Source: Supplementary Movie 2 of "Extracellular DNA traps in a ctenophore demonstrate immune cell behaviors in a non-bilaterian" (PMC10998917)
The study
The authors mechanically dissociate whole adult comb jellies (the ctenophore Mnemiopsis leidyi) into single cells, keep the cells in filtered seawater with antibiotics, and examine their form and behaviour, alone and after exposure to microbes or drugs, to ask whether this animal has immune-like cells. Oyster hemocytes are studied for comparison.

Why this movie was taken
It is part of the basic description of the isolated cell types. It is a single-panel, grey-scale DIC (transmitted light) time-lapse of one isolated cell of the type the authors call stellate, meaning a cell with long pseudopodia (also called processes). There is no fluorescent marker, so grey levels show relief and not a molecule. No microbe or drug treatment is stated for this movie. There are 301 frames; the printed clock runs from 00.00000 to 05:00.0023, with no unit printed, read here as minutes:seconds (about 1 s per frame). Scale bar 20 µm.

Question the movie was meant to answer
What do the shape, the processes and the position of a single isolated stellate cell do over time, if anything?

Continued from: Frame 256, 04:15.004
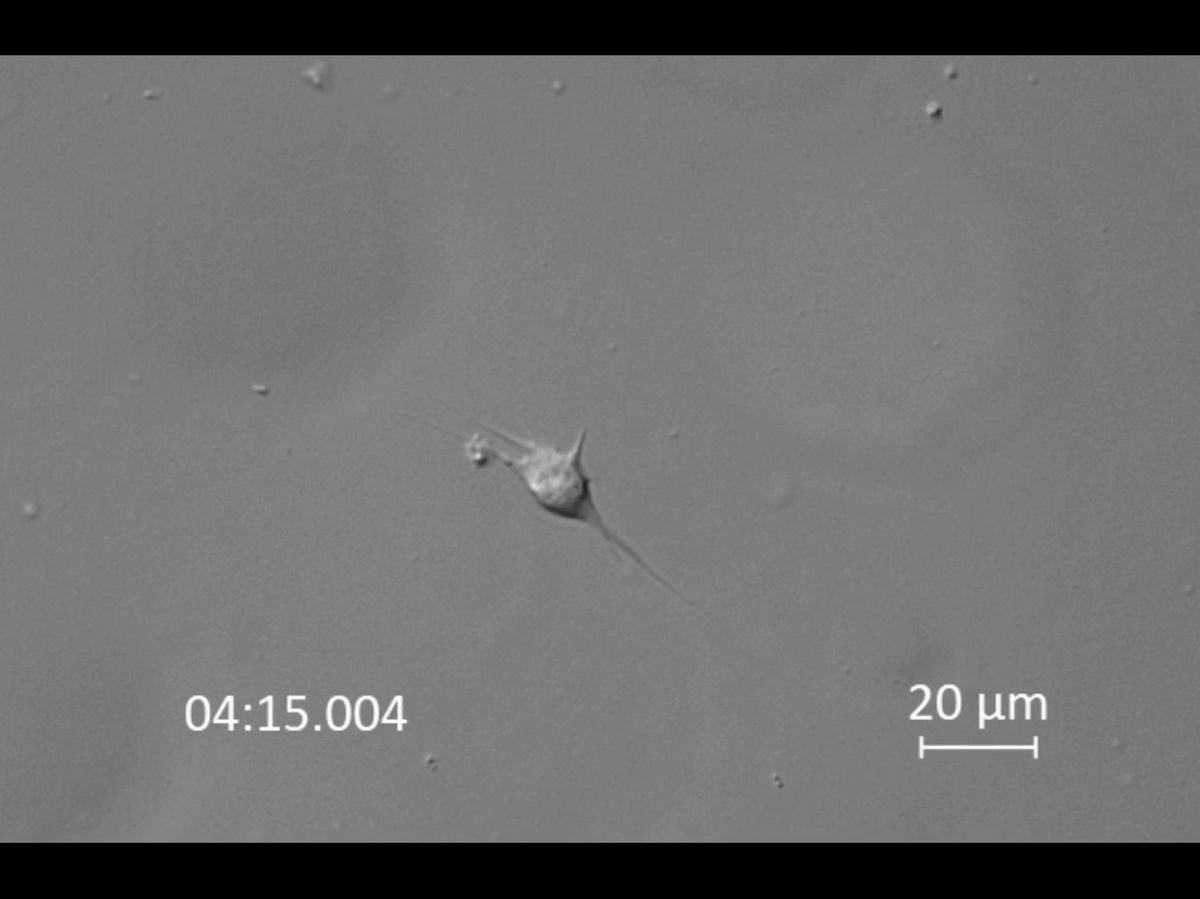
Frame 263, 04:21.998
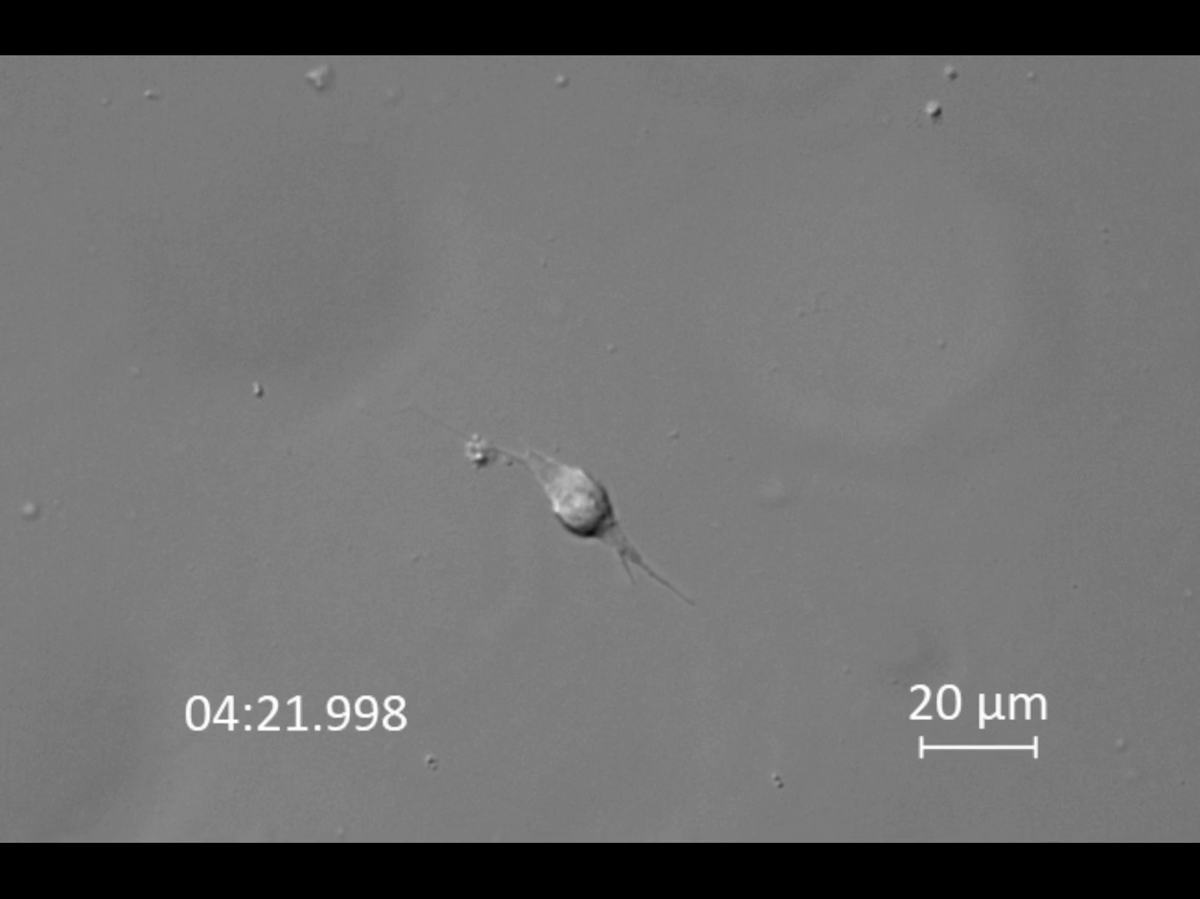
The cell keeps hauling itself along the chosen arm, its body sliding another 5–6 µm in 7 s (about 0.8 µm/s) while the leading tip holds. The arm therefore shortens again without a new advance at its tip. A side branch does grow near its base, becoming obvious from about 04:18 and reaching roughly 5–6 µm. This could be a new probing process, since it points forward and away from the main shaft, although an initially faint process may have thickened.

Behind, the cell simplifies by release and bundling. The upper rear thread loses its outer part at about 04:19, and its thick inner strand swings onto the tether near the clump by 04:20 instead of simply withdrawing, leaving a fork that opens toward the body. The stout remnant of the old main arm shrinks steadily into the body, which becomes a smoother teardrop.

The granular clump stays fixed while the tether stretches further, still without uptake. In the same second that the upper strand joins, the remaining thread beyond the clump bows, its far end still in place, so it probably bears little tension now. That weakens my view of both trailing threads as taut anchors; the rear tether may carry more of the resistance.

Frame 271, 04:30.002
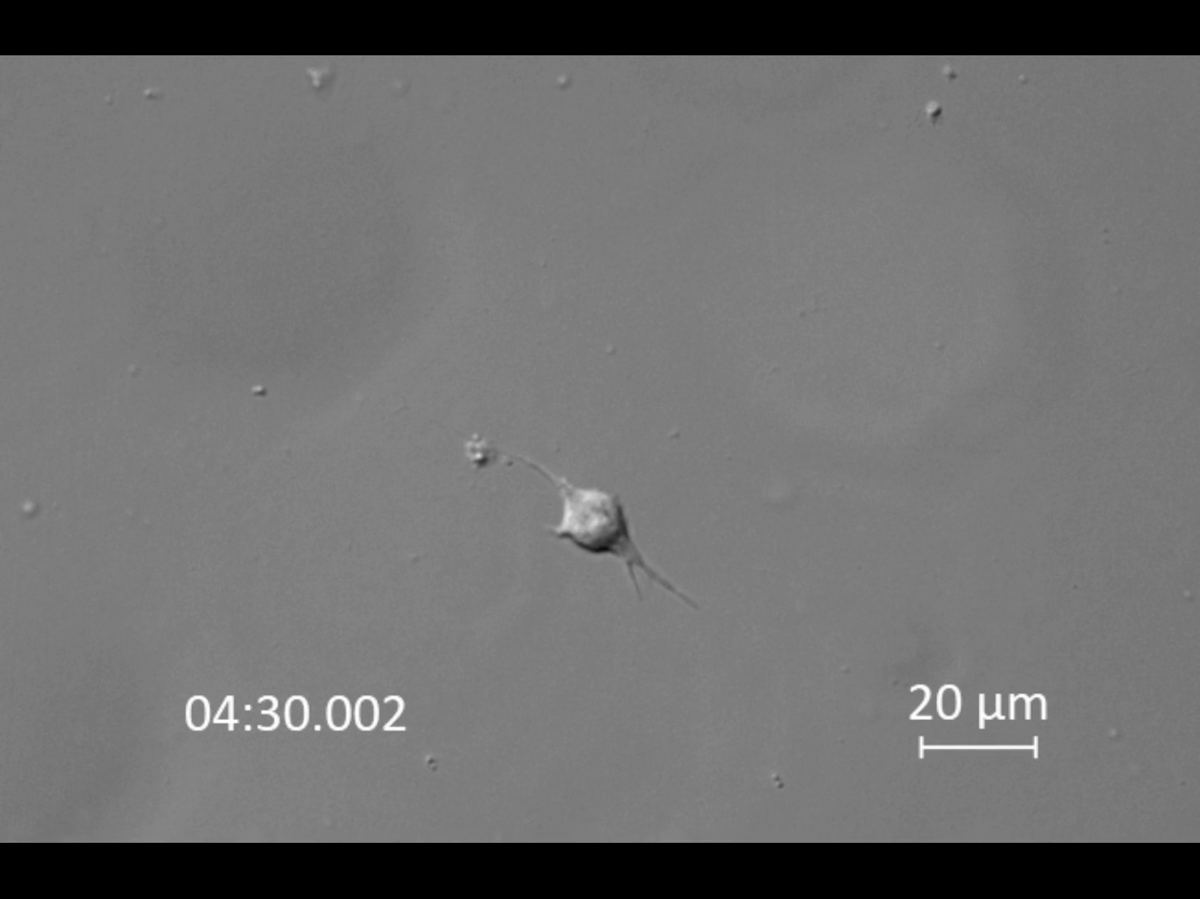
The cell keeps pulling itself along the chosen arm, but at about half its earlier pace: the body moves roughly 4 µm in 8 s (about 0.5 µm/s), while the leading tip gains under 1 µm. The side branch lengthens to about 8 µm and its tip advances some 3–4 µm, more than its base is carried. This supports real growth of a probing process, making the front forked.

The forked rear strands close into one thread as the teardrop body rounds up, probably by zipping together from the clump end while the body takes back their cytoplasm. The tether to the fixed clump is now about 13 µm long, thin and slightly bowed, so I doubt my suggestion that it carries most of the rear resistance. Weaker pull from the shortened arm, or remaining adhesion under the body, could explain the slowing. The trailing thread beyond the clump becomes very faint.

A short spike also emerges at the rear flank, either a new probe or a strand drawn from a stuck point. The clump is left behind without visible uptake.

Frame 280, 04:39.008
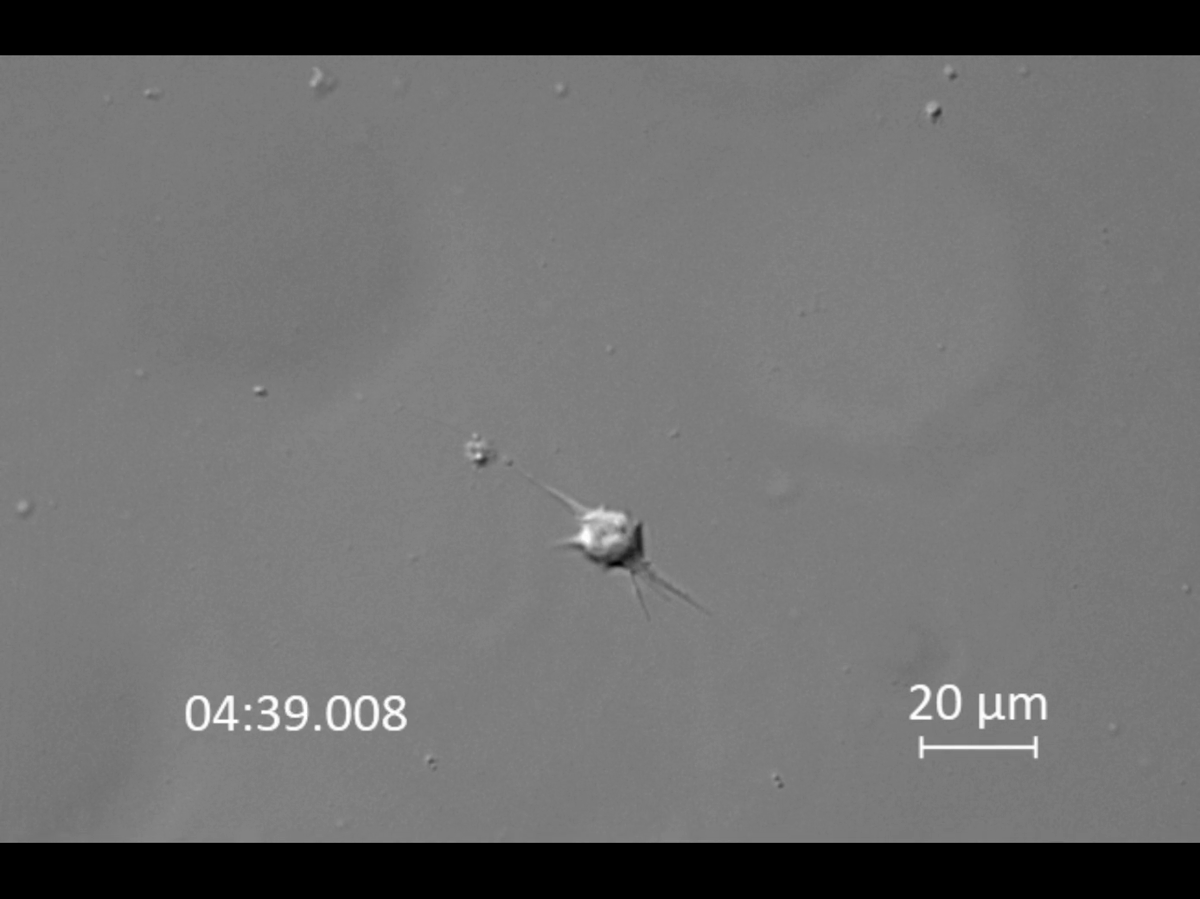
The cell keeps crawling along its chosen arm at the same reduced pace, its body moving about 4 µm in 9 s (0.4–0.5 µm/s), but it now extends its front again. The leading tip gains about 2 µm and the side branch's tip about 3–4 µm as that branch lengthens to roughly 9 µm. A faint short prong may lie between them. Pulling and protrusion therefore overlap here, unlike the earlier extend-then-pull sequence.

Behind, the bowed tether straightens by about 04:34 and then stretches on to about 16 µm, while the clump stays fixed. It has probably regained tension, so it may again resist the body. The thread beyond the clump is faintly visible once more, so its earlier fading was not loss; focus or renewed tension could explain this.

The rear-flank spike lengthens, but its tip shifts about 3 µm, so a simple strand from a fixed point is unlikely. The body becomes more angular and rougher, perhaps from cortical contraction. Still no uptake is visible.

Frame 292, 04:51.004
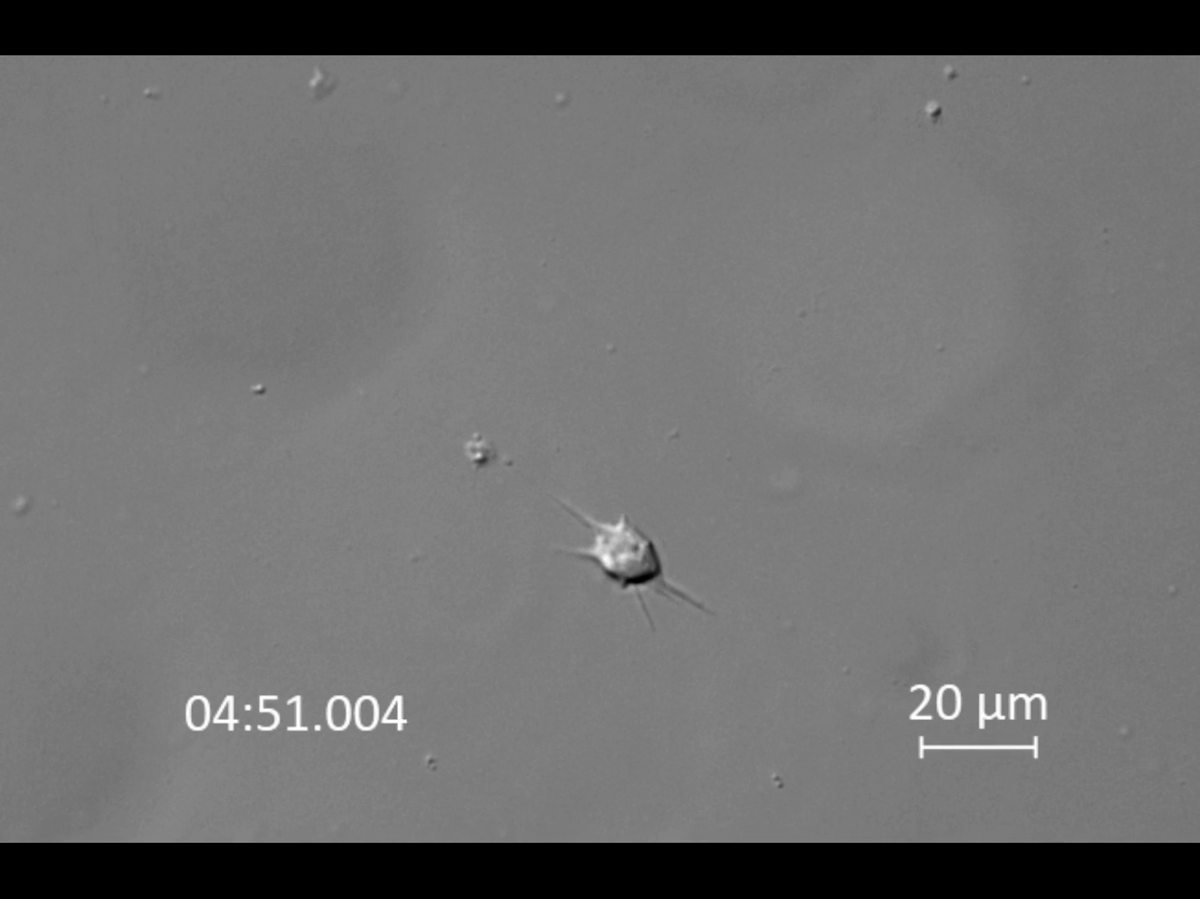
The cell is still crawling along its chosen arm but is running down. The body moves about 4 µm in 12 s, more slowly after about 04:43, while the leading tip gains about 1 µm. The arm therefore shortens by roughly 3 µm, and the side branch, whose tip advances only about 2 µm, also becomes slightly shorter. Pulling again outpaces protrusion, which may leave less arm to haul on.

Behind, the tether drains as it lengthens. From about 04:45 its thick, easily seen part recedes gradually with the body, but a very faint straight thread, about 18 µm long, still joins it to a granule beside the fixed clump. It has thinned rather than broken. With no snap and no speeding up of the body, the tether probably was not the main brake, contrary to my last suggestion.

The rear-flank spike lengthens to about 7 µm with its tip nearly still. Though earlier I doubted a fixed point, the tip has probably now attached and is being stretched. The body sharpens into corners, perhaps where cortical tension meets adhesions.

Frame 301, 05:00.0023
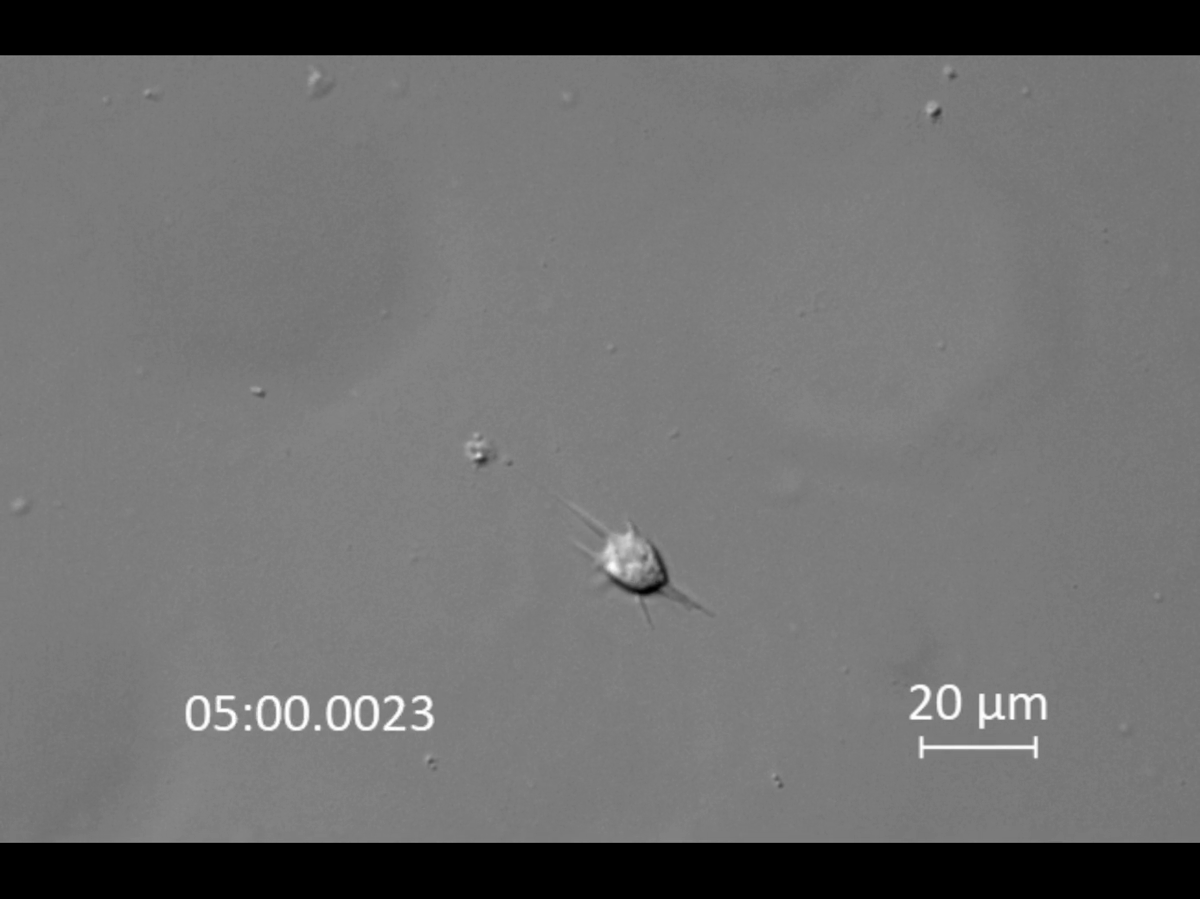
The cell is still creeping along its chosen arm but has nearly stalled: its body moves only about 2 µm in 9 s (0.2 µm/s), roughly two-thirds of its pace in the previous interval. The leading tip holds without advancing, and the side branch shortens by roughly 2 µm, so protrusion at the front has lapsed along with pulling. A shortened arm and no newly extended front to grip probably leave little traction.

The rear-flank spike loses its hold: from about 04:54 its tip follows the body by some 3 µm and swings, so the attachment I proposed was brief. Other short spikes project from the flanks, one becoming visible by about 04:54, so the cell still remodels its surface. The body becomes a smoother oval, consistent with relaxed cortical tension.

The drained tether persists as a faint thread about 20 µm long, still running to the granule beside the stationary clump, so even a long, thin connection survives without visibly holding the body back. The movie ends with the clump about 33 µm behind and no uptake visible.

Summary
This isolated stellate cell moves by pulling its body along long, substrate-held processes, without a broad lamella. It begins bipolar, spanning about 100 µm. Within 15 s one arm drains to an anchored thread. From about 00:52 the body slides toward that arm at up to 0.9 µm/s, while the rear tip recoils around 01:08. A small front advance at 01:20–01:27 is not kept. The cell stalls, then reverses to 02:07 as its slack rear arm tightens. From 02:07 to 03:21 it extends several processes, some of which swing and join others, and spreads nearly in place, probably under balanced pulls. It then extends and thickens one arm, turns from 03:52, releases or bundles its rivals and crawls along that arm, slowing from 0.9 to 0.2 µm/s by 05:00. Probably contraction, adhesion turnover and cytoplasm shifting between processes drive these changes, but unlabelled DIC shows no molecules. The granular clump is touched and tethered, without visible uptake.

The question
Shape, processes and position all change. The movie answers this clearly for one cell, but not for the mechanism. The 100 µm bipolar form (00:00) becomes compact with two opposed arms (01:20), many-armed (02:43), pear-shaped (04:15) and finally a short-armed oval spanning about 35 µm (05:00). Processes extend, thin, refill, branch, swing, join and withdraw. The body crosses roughly 25–30 µm, partly reverses, then turns and travels about 35 µm more, ending about 25 µm from its start. Nearby debris moves only about 0.3 µm, which excludes drift. Another stellate cell, in Supplementary Movie 1, also switches between many-armed and bipolar forms and travels about 70 µm in 10 min, so this behaviour is not unique to one cell. An immune role is not tested here: motility fits one, but no uptake is visible. Supplementary Movie 3, described as phagocytosis, shows fluorescent E. coli within the outline of a stellate cell.

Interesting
1. Processes join sideways: a fine rear process meets the trailing arm (01:31–01:33), a swinging process lands on and kinks the main arm's thread (02:20), two strands close into one (02:50), and rear strands zip onto the tether (04:19–04:30). Bundling could strengthen an arm, and cytoplasm may then refill it. Zipping of actin bundles is known in fibroblasts (PMC7296148). I am fairly sure of the contacts, unsure whether membranes fuse. Test with membrane and cytoplasmic dyes, three-dimensional imaging and actin and microtubule labels.

2. The cell turns by choosing among existing processes after a multi-armed pause. The chosen arm extends, then thickens, before the body moves, and loss of rivals accompanies the turn. This could be a mechanical contest between pulls. The sequence is clear, the cause uncertain, with only one turn followed closely. Test by laser-cutting single arms, traction-force microscopy and myosin inhibition.

3. A strand joins the rear to the granular clump and thins but does not visibly break, reaching about 20 µm. It is continuous with the base of a rear process that ran across the clump, so it is probably a retraction fibre of the cell, pinned there in passing; secreted or sticky material remains possible. Contact without uptake might reflect selectivity. I am fairly sure of the connection, moderately sure of its origin. Test with membrane, DNA and carbohydrate stains, electron microscopy, and defined beads or microbes offered for uptake.

